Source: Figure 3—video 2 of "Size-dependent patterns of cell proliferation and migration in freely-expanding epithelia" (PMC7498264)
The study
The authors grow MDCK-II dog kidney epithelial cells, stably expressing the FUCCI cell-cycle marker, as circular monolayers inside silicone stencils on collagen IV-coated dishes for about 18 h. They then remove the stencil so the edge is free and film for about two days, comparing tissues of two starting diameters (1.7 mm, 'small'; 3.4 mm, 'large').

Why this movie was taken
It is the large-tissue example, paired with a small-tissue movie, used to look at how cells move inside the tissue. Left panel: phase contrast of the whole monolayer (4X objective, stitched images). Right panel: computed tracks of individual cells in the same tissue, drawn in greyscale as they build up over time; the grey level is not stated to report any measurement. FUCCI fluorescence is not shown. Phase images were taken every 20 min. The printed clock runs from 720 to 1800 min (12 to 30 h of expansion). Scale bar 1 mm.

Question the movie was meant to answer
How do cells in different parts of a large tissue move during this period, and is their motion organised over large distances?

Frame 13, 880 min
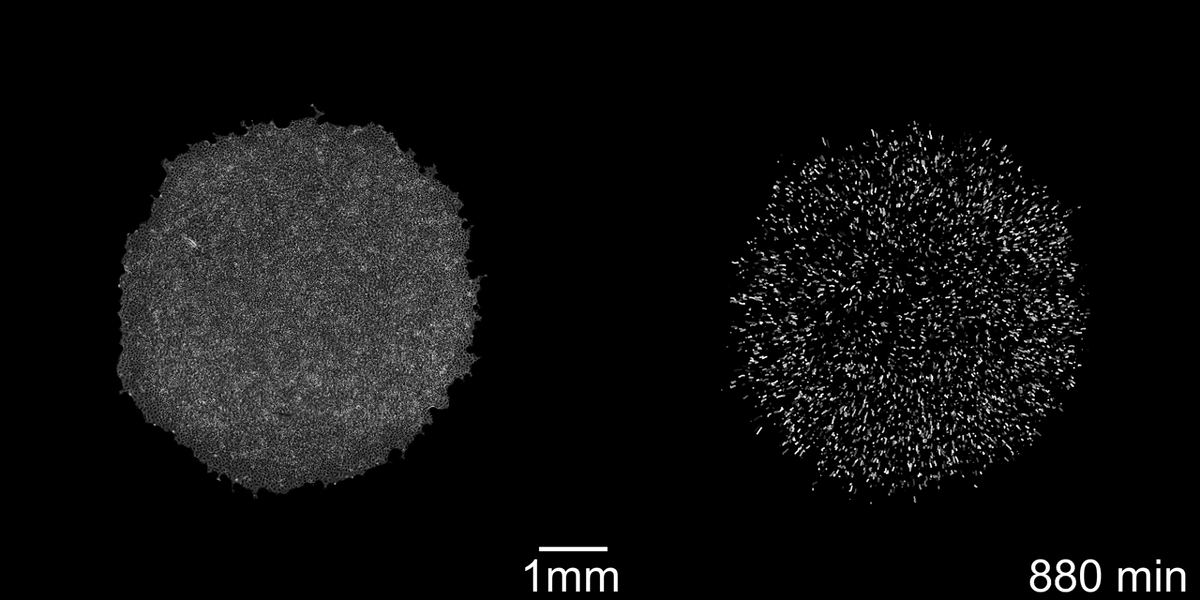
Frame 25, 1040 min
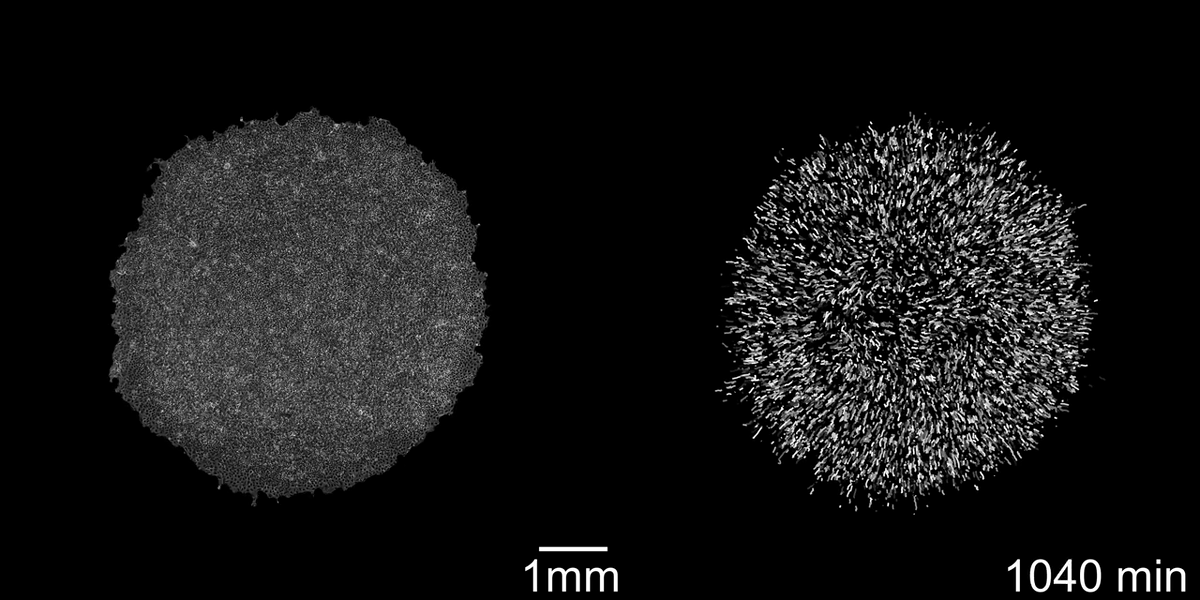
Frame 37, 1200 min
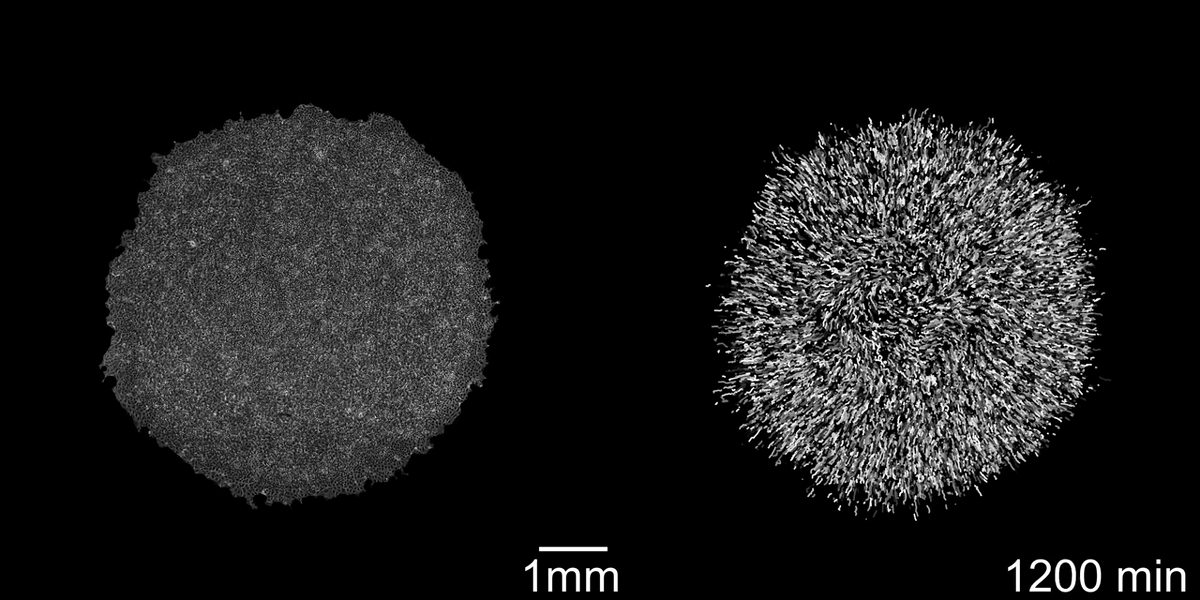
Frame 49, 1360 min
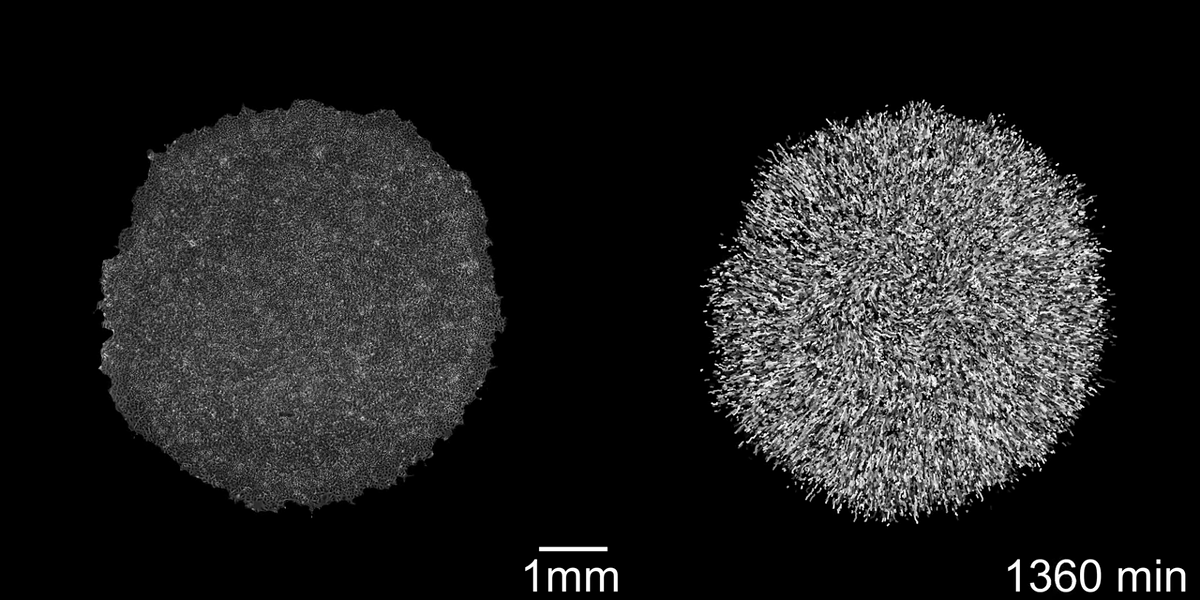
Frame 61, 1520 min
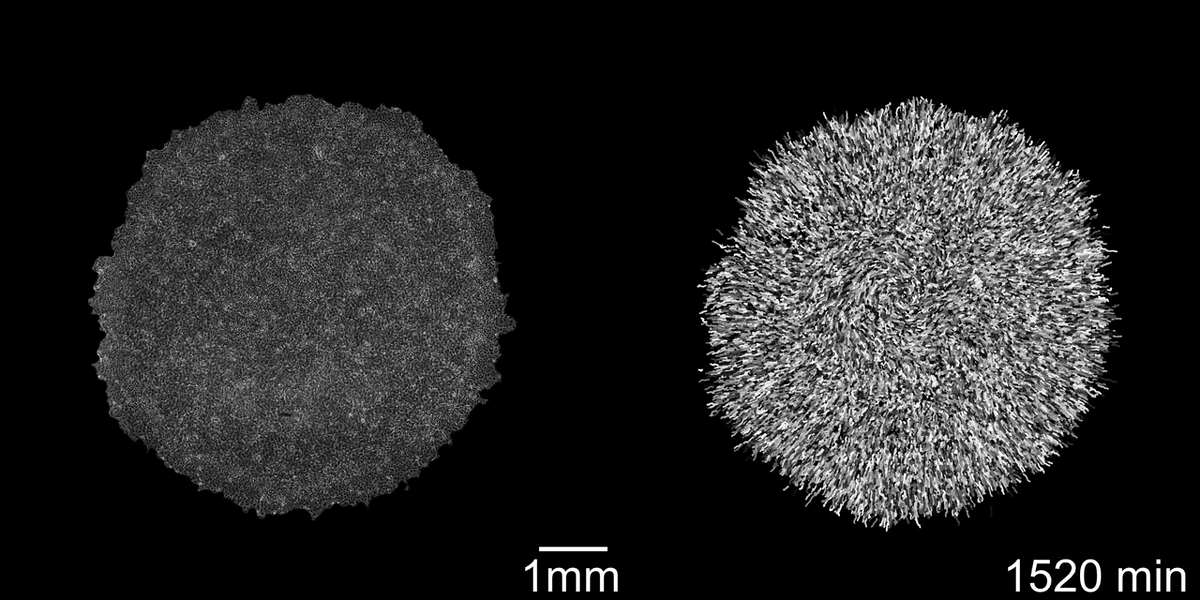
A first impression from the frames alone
One millimetre-scale vortex forms early, stays in place and keeps one handedness for about 15 h in a freely expanding sheet. Seen: central tracks build into nested arcs around one nearly fixed point, clear by 1140-1240 min and again from about 1440 min. The notes measured counterclockwise drift in phase contrast from 880 min, so the arcs are not only a track-display effect. Known: unconfined MDCK velocities are usually correlated over about 200 µm, and stable rotation is mainly described in confined discs. Here no wall surrounds the swirl, yet it neither wanders nor reverses. Inference: distance from the edge may act as soft confinement, or a local difference in density, substrate or initial shear may pin the swirl.

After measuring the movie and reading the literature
Steady central swirl in a spreading cell sheet
In one of two large, freely spreading kidney-cell sheets measured, the middle turns slowly counterclockwise around a nearly fixed point for at least 17 hours; this is real, but it is the large vortex that the source paper itself reports and shows with this movie.

What could not be tested comes first. The movie begins at 12 h, so the swirl's formation is not seen; cell density cannot be counted in it; and the only other large tissue available does not show a lasting swirl. Nothing here shows what causes the swirl or holds it in place.

The first reader saw the middle of a large sheet turn around one nearly fixed point. I tested this on the phase images alone. A third of the frames are repeats, leaving 55 time points. With motion of the outer ring subtracted, core cells move counterclockwise in 53 of 53 overlapping frame pairs, at about 12 um/h early, 18 near 20 h and 6 at the end. Control centres elsewhere give about zero. The outer ring hardly turns, so stage rotation is excluded. A synthetic swirl was recovered within 14% where it was strong. The core sits off the tissue centre and stays within 0.2 mm, though it is less well defined in the first and last windows. The turn is modest: about 54 degrees for inner cells in 17.7 h.

Other tissues vary. Three of three small circles have a one-sign central vortex, all clockwise. Two ellipses have a weak counterclockwise core. The second large tissue has early patches of both signs, then a swirl of about 3 um/h that is gone by about 26 h. So a long-lived swirl is counted in one of two large tissues. Handedness differs among tissues, but in my sample it goes with shape and size, so the paper's near-even split in 68 tissues is the better evidence against a fixed hand. The printed scale bar seems short by about 1.25 times, so speeds and lengths here should be lowered by about a fifth.

The phenomenon is not new. The paper has a section on these vortices and cites this movie. It calls them persistent, similar in absolute size in small and large tissues, and often off-centre in large ones. Figure 3A shows a large tissue's swirl over 10-30 h, and a supplement shows core vorticity mainly of one sign in a large tissue until about 28 h. Vortices are shown in low-density patches, which is association, not cause. The authors' flow-polarity feedback is a model this movie cannot test. Persistent unconfined rotation is also described in small T84 colonies.

What remains is one core-position track in one tissue.

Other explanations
1) Stage rotation or stitching drift: under 2%. The outer ring turns at most 0.6e-3 rad/h and control centres show no such swirl.
2) Track-drawing effect: under 2%. Measured in phase images without the tracks.
3) Intrinsic left-right bias of MDCK cells: about 3%. Here 3 of 7 tissues turn clockwise and 4 of 7 counterclockwise, though sign is confounded with shape and size (all small circles clockwise). The paper's near-even split in 68 tissues is the stronger evidence.
4) Position or sign set by initial shear or seeding: about 25% as a contributor. Untested; the movie starts at 12 h.
5) Low-density patch as a cause rather than a consequence: about 35% as a contributor. Co-occurrence is the paper's; untested here.
6) Soft confinement by distance to the edge: cannot tell. Small circles have near-centred vortices, this large tissue an off-centre one, and one large tissue has none that lasts.

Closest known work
Nearest: PMC7498264, the source (opened: checks and figures): same phenomenon and same movie. Left as new: only a core-position track over time in one tissue. PMC9943890 (opened): persistent one-direction rotation of freely expanding T84 colonies, both hands equally likely; differs in being small colonies turning as a whole disc. PMC9276766 (opened by keyword): only laboratory 'vortexed' matches. Abstracts only, so leads not tests: PMC4686989 (model, polarity aligning with velocity gives rotation under confinement) and PMC11023523 (vortex-antivortex pairs that annihilate).

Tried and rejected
Whole-tissue rotation and drift (outer-ring fit). Control centres at 1.5 mm. Synthetic swirl as a positive control. Shared handedness (3 clockwise, 4 counterclockwise). Scale bar checked against Figure 1-video 1: short by about 1.25x here and about 1.5x in the paired small-tissue video. Not run: density against core position (14.6 um per pixel by the printed bar is too coarse and FUCCI is not shown), velocity correlation length, core position over time in the other tissues, and adhesion perturbation (needs new experiments).

